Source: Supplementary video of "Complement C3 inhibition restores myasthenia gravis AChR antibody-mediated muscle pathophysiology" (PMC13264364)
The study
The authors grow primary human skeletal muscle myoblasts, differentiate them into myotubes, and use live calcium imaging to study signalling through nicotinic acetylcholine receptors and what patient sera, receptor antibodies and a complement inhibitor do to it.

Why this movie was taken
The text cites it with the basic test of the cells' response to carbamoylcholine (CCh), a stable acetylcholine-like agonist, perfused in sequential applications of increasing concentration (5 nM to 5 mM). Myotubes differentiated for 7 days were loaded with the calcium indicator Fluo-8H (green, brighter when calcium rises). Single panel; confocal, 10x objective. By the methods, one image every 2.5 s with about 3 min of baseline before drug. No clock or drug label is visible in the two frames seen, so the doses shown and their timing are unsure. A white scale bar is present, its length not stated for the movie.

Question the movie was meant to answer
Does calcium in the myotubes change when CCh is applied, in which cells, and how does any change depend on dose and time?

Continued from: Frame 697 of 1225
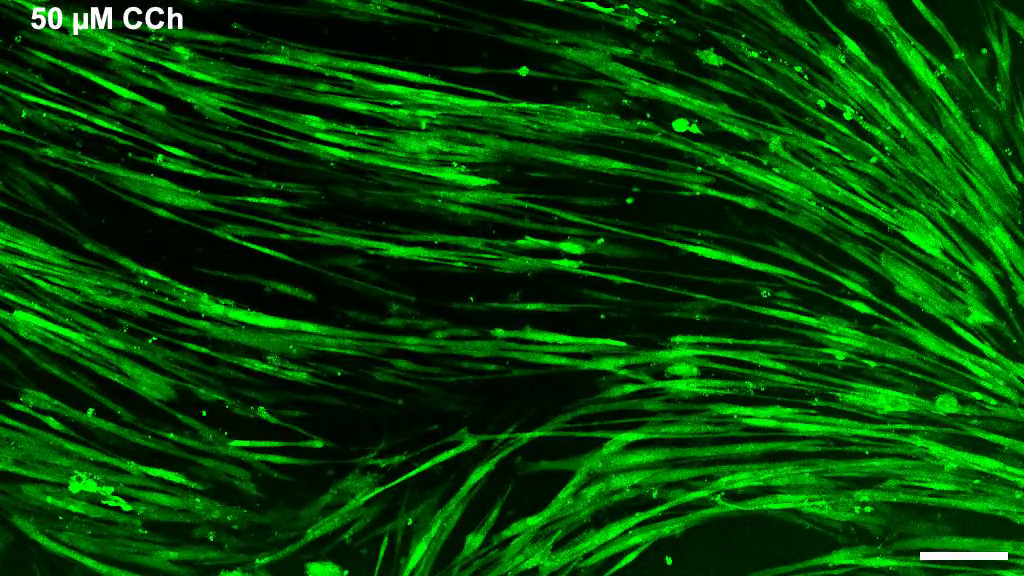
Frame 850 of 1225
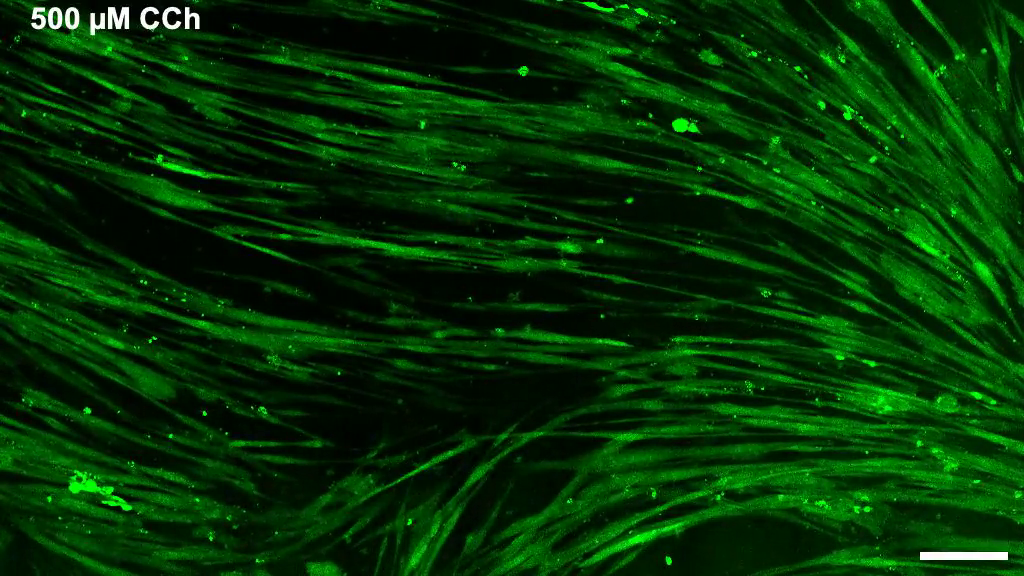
The myotubes hold a calcium plateau well past the end of the 50 µM carbamoylcholine label, then drop to rest together. Fluo-8H slips only slightly over about 50 images, through a stretch when the label is already gone. It then falls sharply across all bundles, including the lower arch, the slow-clearing broad myotube and the tapered central one, with the steepest part about 42 images after the label ends, roughly 105 s at 2.5 s per image.

A late, shared drop suggests agonist lingered until washout reached the cells. The delay is longer than after 2 or 5 µM, about 30 images, as expected if a higher dose takes longer to dilute below its effective level. The label therefore marks perfusion switching rather than exposure. The plateau probably reflects a receptor population that escapes complete desensitisation, as the small steady current at high agonist shows in other work (PMC8366537); its removal lets SERCA and extrusion win.

The 500 µM label has appeared within the last 25 images, without a shared response. One stretch of an upper-left myotube has been brightening over the last ten or so images, either spontaneously or as an early responder. The bright arching-bundle stretch has looked so since the start, probably from thickness or loading.

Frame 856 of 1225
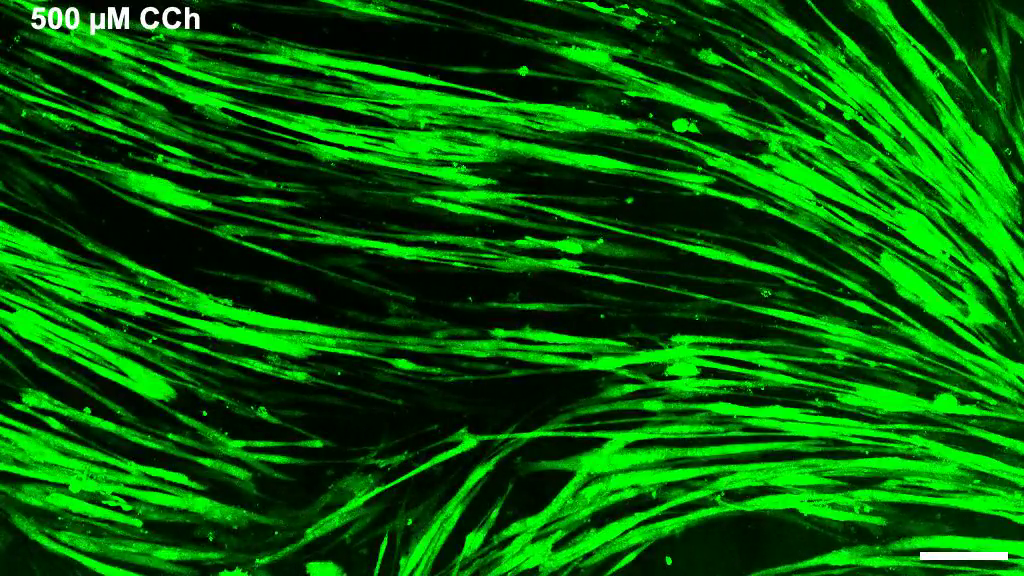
The myotubes answer 500 µM carbamoylcholine with the most abrupt calcium rise so far. Two images after rest, Fluo-8H already saturates the club-ended and other broad left-hand myotubes and parts of the swept bundles, while the lower arching bundle has barely moved. Three images later, about 7.5 s if each movie frame is one acquisition, much of the arch saturates too, and the rise then nearly flattens, at least on the display. The saturated area is no larger than under 50 µM, so recruitment may be near its limit.

The arch still reaches half its rise about two images after the left-hand bundle, as under 50 µM, but then completes it almost as soon, probably because a steeper agonist rise opens enough receptors to trigger store release. Its order after the other bundles persists, so later drug arrival or lower sensitivity both remain possible. Some slender gap cells also brighten, though others stay dim.

The upper-left stretch that brightened first stays bright as its neighbours rise past it, so it was probably an early responder rather than a chance discharge. Receptors and stores evidently recovered well after 50 µM; no clear shortening accompanies the rise.

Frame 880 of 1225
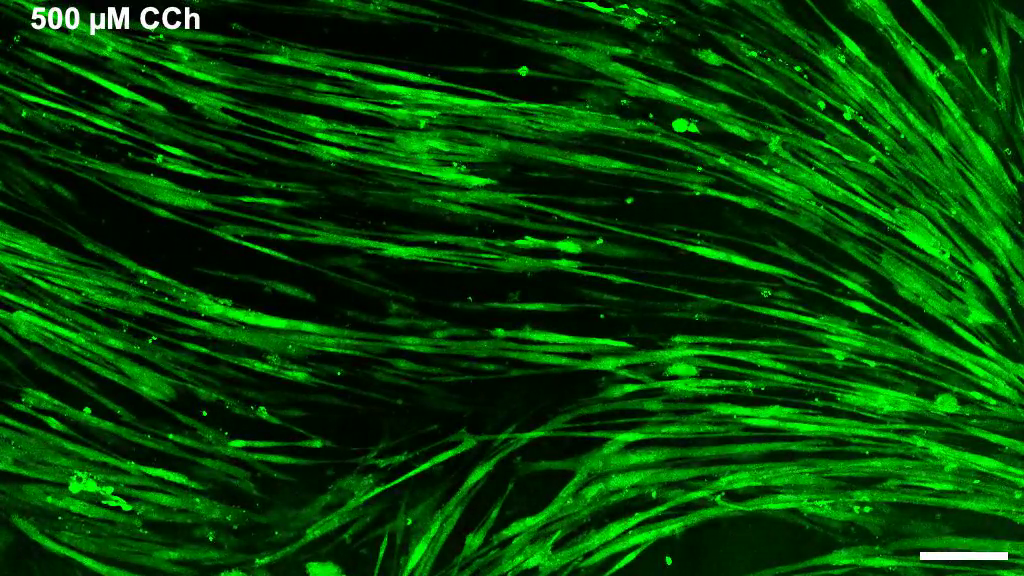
The myotubes bring calcium down under 500 µM carbamoylcholine faster than at any earlier dose. The club-ended and other broad left-hand cells hold Fluo-8H near saturation for about four images, leave it by eight and reach moderate signal by about twelve, roughly 30 s if each movie frame is one acquisition. They then decline slowly toward a plateau, while debris stays bright.

Because the label is still showing and washout lags it, the cells are limiting their own response. A higher hidden peak would delay exit from saturation, so the earlier exit strengthens the case for faster decay. Faster receptor desensitisation fits, perhaps aided by agonist blocking open channels at this dose; Cav1.1 inactivation and store depletion remain possible.

The lower arching bundle dims almost in step this time, though it stays somewhat brighter, so its slower decay partly gives way at high dose. The slow-clearing broad myotube again outlasts its immediate neighbour, supporting a cell-specific trait, but it too is fading.

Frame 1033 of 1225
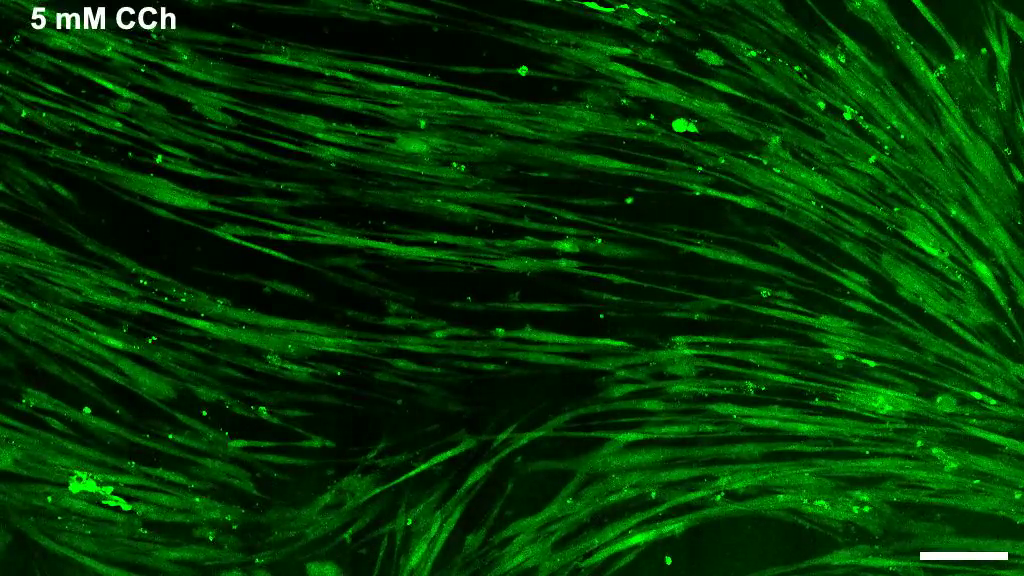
The myotubes again hold a calcium plateau after 500 µM carbamoylcholine and then drop to rest together. Fluo-8H fades while the label still shows. It dips and recovers a little after the label goes, but dim non-responding cells do the same, so that wobble is probably focus. The responding cells then fall sharply across all bundles about 54 images after the label ends, roughly 135 s, while the non-responding cells stay level, and they stay low afterwards.

This repeats the late drop after 50 µM, some 12 images later. Agonist at ten times the dose should take longer to wash below its effective level, so the delay supports lingering drug holding a residual receptor drive open, rather than slow calcium pumping. Some receptors therefore stay active even at this dose.

Cells still differ: in the central bundles, the myotube with a bright tapered end stays near its peak until this drop, well after its neighbours have dimmed, probably reflecting slower desensitisation or weaker SERCA uptake. It and the broad myotube edging the left-hand bundle then fall with the rest.

The 5 mM label has appeared within the last 26 images without a shared response, consistent with wash-in lag. The low baseline shows that calcium clearance still works, but not whether receptors have recovered.

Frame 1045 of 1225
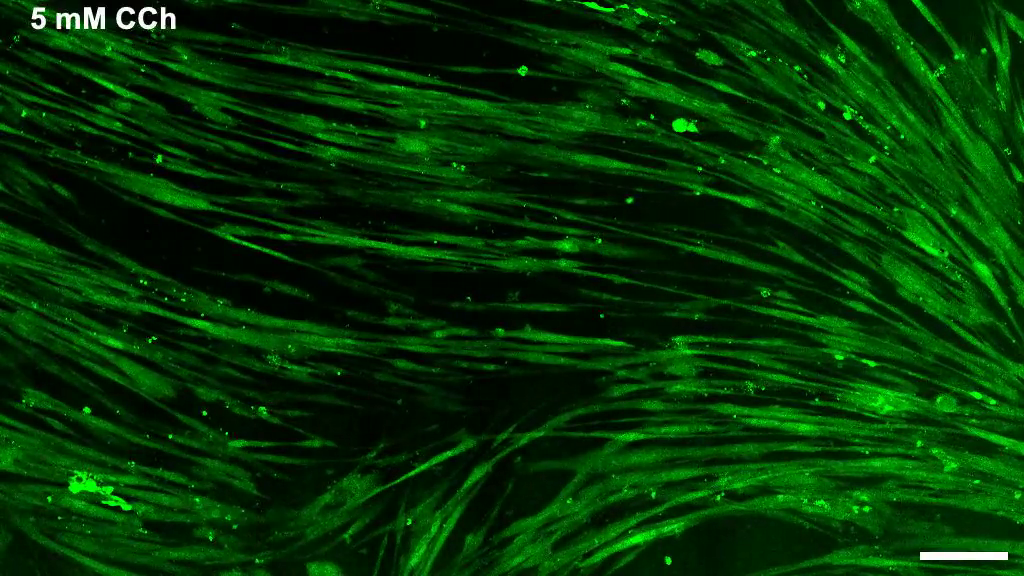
The myotubes stay at rest under the 5 mM carbamoylcholine label, with no shared calcium response yet. Over twelve images, about 30 s if each movie frame is one acquisition, Fluo-8H changes little in the left-hand, swept and lower arching bundles. Faint shifts in contrast among central cells are no larger than a slight focus change could produce. Because a quiet period followed the label at every lower dose, agonist has probably still not reached the cells at an effective concentration. The quiet is therefore not evidence that receptors remain desensitised after 500 µM; a failure to respond later would be.

The bright stretch of one arching-bundle myotube holds steady, as it has at every rest since the movie began, and it rose further at every dose. Greater thickness or heavier dye loading explains it better than a discharge. The steady signal elsewhere suggests that calcium entry and leak are balanced by SERCA uptake and extrusion, giving a stable baseline for this dose.

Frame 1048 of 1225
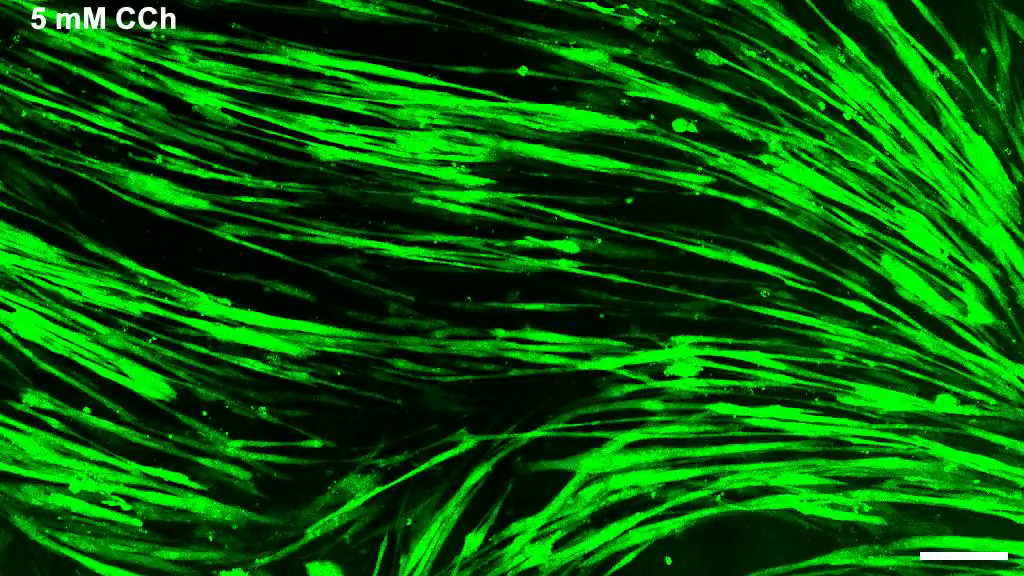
The myotubes answer 5 mM carbamoylcholine with an abrupt calcium rise across nearly the whole culture. Within two images of rest, Fluo-8H saturates the club-ended and other broad left-hand cells. By the third, about 7.5 s if each movie frame is one acquisition, the swept bundles and much of the lower arch are also saturated or close to it. The arch's lag has shrunk to three images or less, as expected if a steeper agonist rise carries even its slower or less sensitive cells quickly to the depolarisation that triggers store release.

The response settles the doubt left by the quiet start: that was wash-in, and enough receptors had recovered after 500 µM to drive a large rise, with releasable calcium probably available too. It does not show full recovery, because saturation hides the peak. A few slender gap cells still brighten little, probably from immaturity. The club-shaped end holds its position, so no clear shortening accompanies the rise. Debris does not brighten.

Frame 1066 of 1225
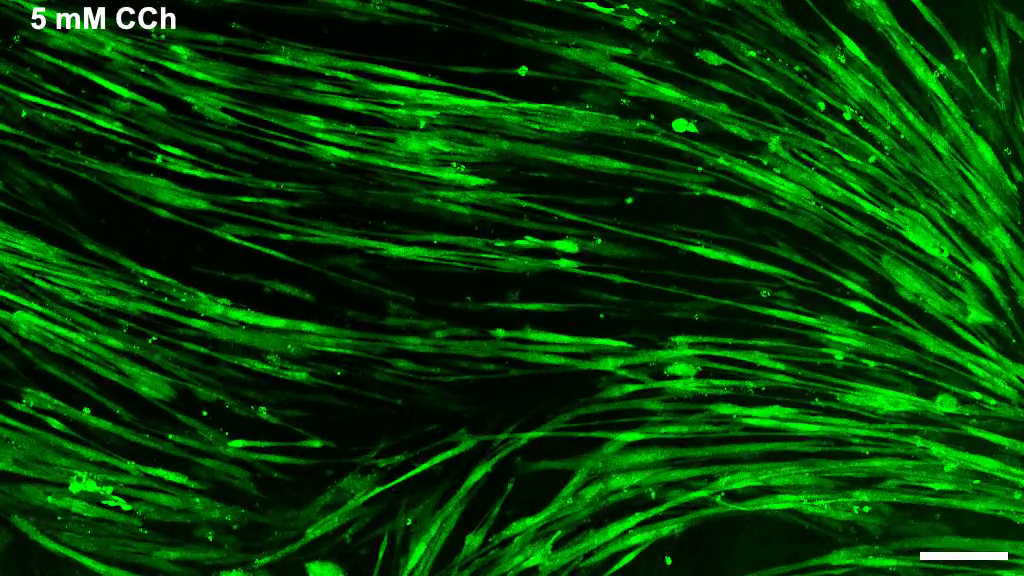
The myotubes clear much of their calcium while 5 mM carbamoylcholine is still present, so even this top dose gives a brief peak. The club-ended and neighbouring left-hand cells stay at Fluo-8H saturation for about three images, leave it by six and reach moderate signal by nine to twelve, roughly 22 to 30 s if each movie frame is one acquisition. The decline then slows.

This fall is faster again than under 500 µM: the bundles lose half their rise about 13 images after half-onset, against 17 to 19. The shutdown has therefore not clearly reached a maximum speed. Faster onset explains part of the gain, since cells now reach the peak together; faster desensitisation, open-channel block by the agonist, Cav1.1 inactivation or store depletion could supply the rest.

The swept bundles fall almost in step. The lower arch dims too but keeps more signal, and the slow-clearing broad myotube again outlasts its neighbour, so both differences persist at the highest dose. Cell outlines hold their positions, with no clear shortening as calcium peaks; in other work human myotubes likewise failed to contract even with calcium driven high (PMC4545874).

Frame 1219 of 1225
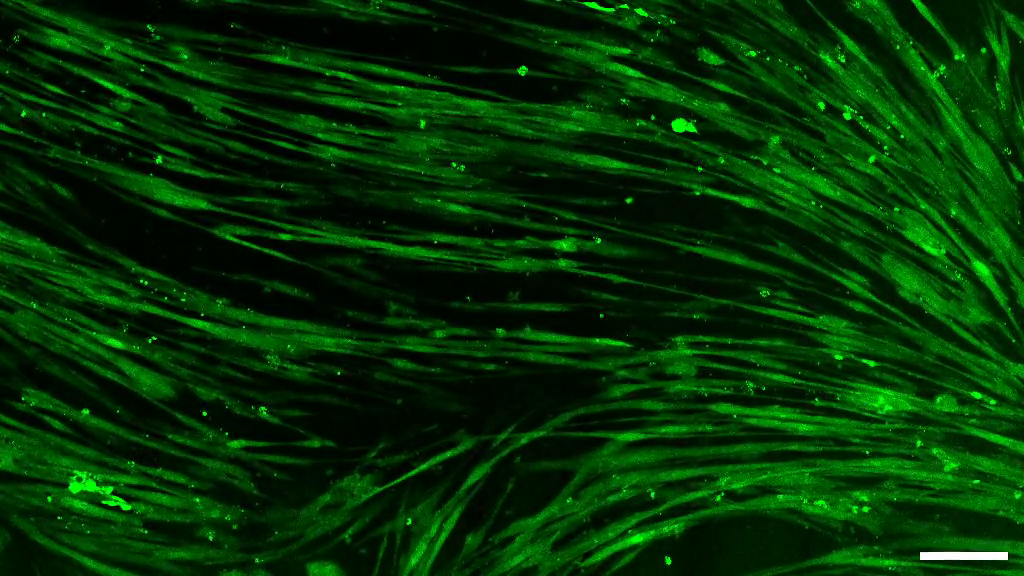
The myotubes finish clearing calcium after 5 mM carbamoylcholine and return to a low, steady level, but not in one smooth decline. Fluo-8H fades slowly while the label shows, then holds nearly level after it goes. Slight waves of brightening appear equally in dim non-responding cells, so they are probably focus rather than calcium. The responding cells then drop across the bundles, most steeply about 57 images after the label ends, roughly 140 s, while non-responding cells stay level.

This late, shared drop came about 42 images after the 50 µM label and 54 after 500 µM. The lengthening fits drug taking longer to wash below an effective level at higher dose, so some receptors stay active until then, even at this dose.

Cells still differ: the central myotube with the tapered bright end, which held its peak until the drop at earlier doses, now clears before it, whereas its neighbours hold on. Deeper desensitisation or a depleted store in that cell could explain the change. The blunt-ended central myotube has all but stopped retracting. The general recovery shows that calcium clearance survived the whole dose series, though receptor recovery is untested.

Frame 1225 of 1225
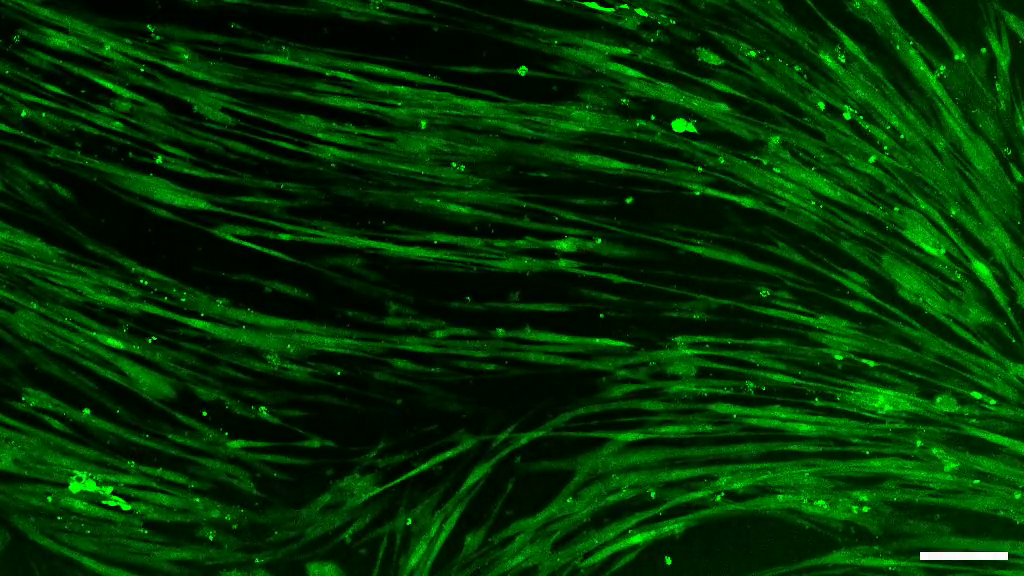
The myotubes stay at rest after washout of 5 mM carbamoylcholine, with no visible calcium event in these last six images, about 15 s if each movie frame is one acquisition. Fluo-8H holds low to moderate in every bundle, and slight differences in crispness are no larger than focus or noise would give. Calcium leak and removal by SERCA and membrane extrusion are therefore probably in balance. The bright stretch of one arching-bundle myotube also holds steady, as it has at rest throughout.

Across the movie, most myotubes responded to every labelled dose from 1 µM to 5 mM, rising more abruptly and, from 2 µM upward, falling sooner as dose increased. Faster receptor desensitisation is the leading guess, but saturation hides the peaks, cumulative exposure accompanies dose, and no final test dose shows how many receptors recovered.

One structural change outlasts the calcium signals: the blunt end of a central myotube now lies about 0.4 scale-bar lengths behind its starting place and has rounded up. It moved fastest around the first dose and then ever more slowly, without steps at later doses, so gradual loss of attachment or slow tension fits better than contraction driven by each calcium rise.

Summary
Myotubes turn receptor activation into a calcium signal. In muscle generally, CCh opens nicotinic receptors, depolarisation triggers store release through Cav1.1 and RyR1, some calcium may enter directly, and SERCA and extrusion clear it. Fluo-8H shows only the resulting calcium.

At 2.5 s per frame, the movie spans about 51 min; each dose is labelled for about 3 min, every 8 min. A few myotubes fired before any label. Most then responded to 1 µM (frame 91), 2 µM (277), 5 µM (475), 50 µM (664), 500 µM (856) and 5 mM (1048). Half-rise came about 31 images after the first label and 17 after the last. Rises became more abrupt with dose, and the lower arch trailed by about two images at 5 to 500 µM. From 2 µM upward, time near saturation shortened from about 24 images to 9. After each dose residual calcium dropped late, about 30 images after the label at low doses and 57 at 5 mM. Calcium returned near rest every time.

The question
Partly answered. Calcium clearly rises with CCh in most myotubes across all bundles: compare rest (frame 1) with 50 µM (664), recovery (430, 1225) and 5 mM (1048). Dim cells that never respond stay level through the fast rises, which excludes a gain change; bright debris is clipped and cannot test this. Higher doses gave faster, more synchronous rises (277, 475, 856, 1048) and earlier decay under agonist (526, 697, 880, 1066).

Peak size against dose is not answered, because the display saturates. Doses below 1 µM carry no label, so no threshold can be set. Cumulative exposure rises with dose, and no antagonist shows that nicotinic receptors mediate the response.

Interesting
Decay quickens with dose, yet a plateau survives until a late shared drop, later at each dose from 50 µM to 5 mM (850, 1033, 1219). Fast desensitisation with a residual active fraction, held until washout, could explain both; Cav1.1 inactivation, store depletion or channel block could speed the decay too. The pattern is fairly sure, the cause is not. Test with single doses on fresh cells in random order, a flow tracer, patch clamp, and potassium or caffeine challenges.

Cells keep individual habits. One broad left-hand myotube repeatedly clears slowly. A long central myotube fires before the drug and again during washout, while most neighbours stay quiet (244, 430), and a broad upper one fires soon after the first three labels (274, 466). This suggests intrinsic excitability with weak coupling, and perhaps one unusually sensitive cell. Moderately sure; test in drug-free recordings with tetrodotoxin or a nicotinic blocker, and with receptor and SERCA staining.

One central myotube slowly retracts its blunt end by about 0.4 scale-bar lengths, fastest around the first dose and without steps at later calcium rises (1, 244, 1225). The retraction is sure; its link to CCh is not, since it began before the shared response. Test with a vehicle-only recording and a myosin inhibitor.

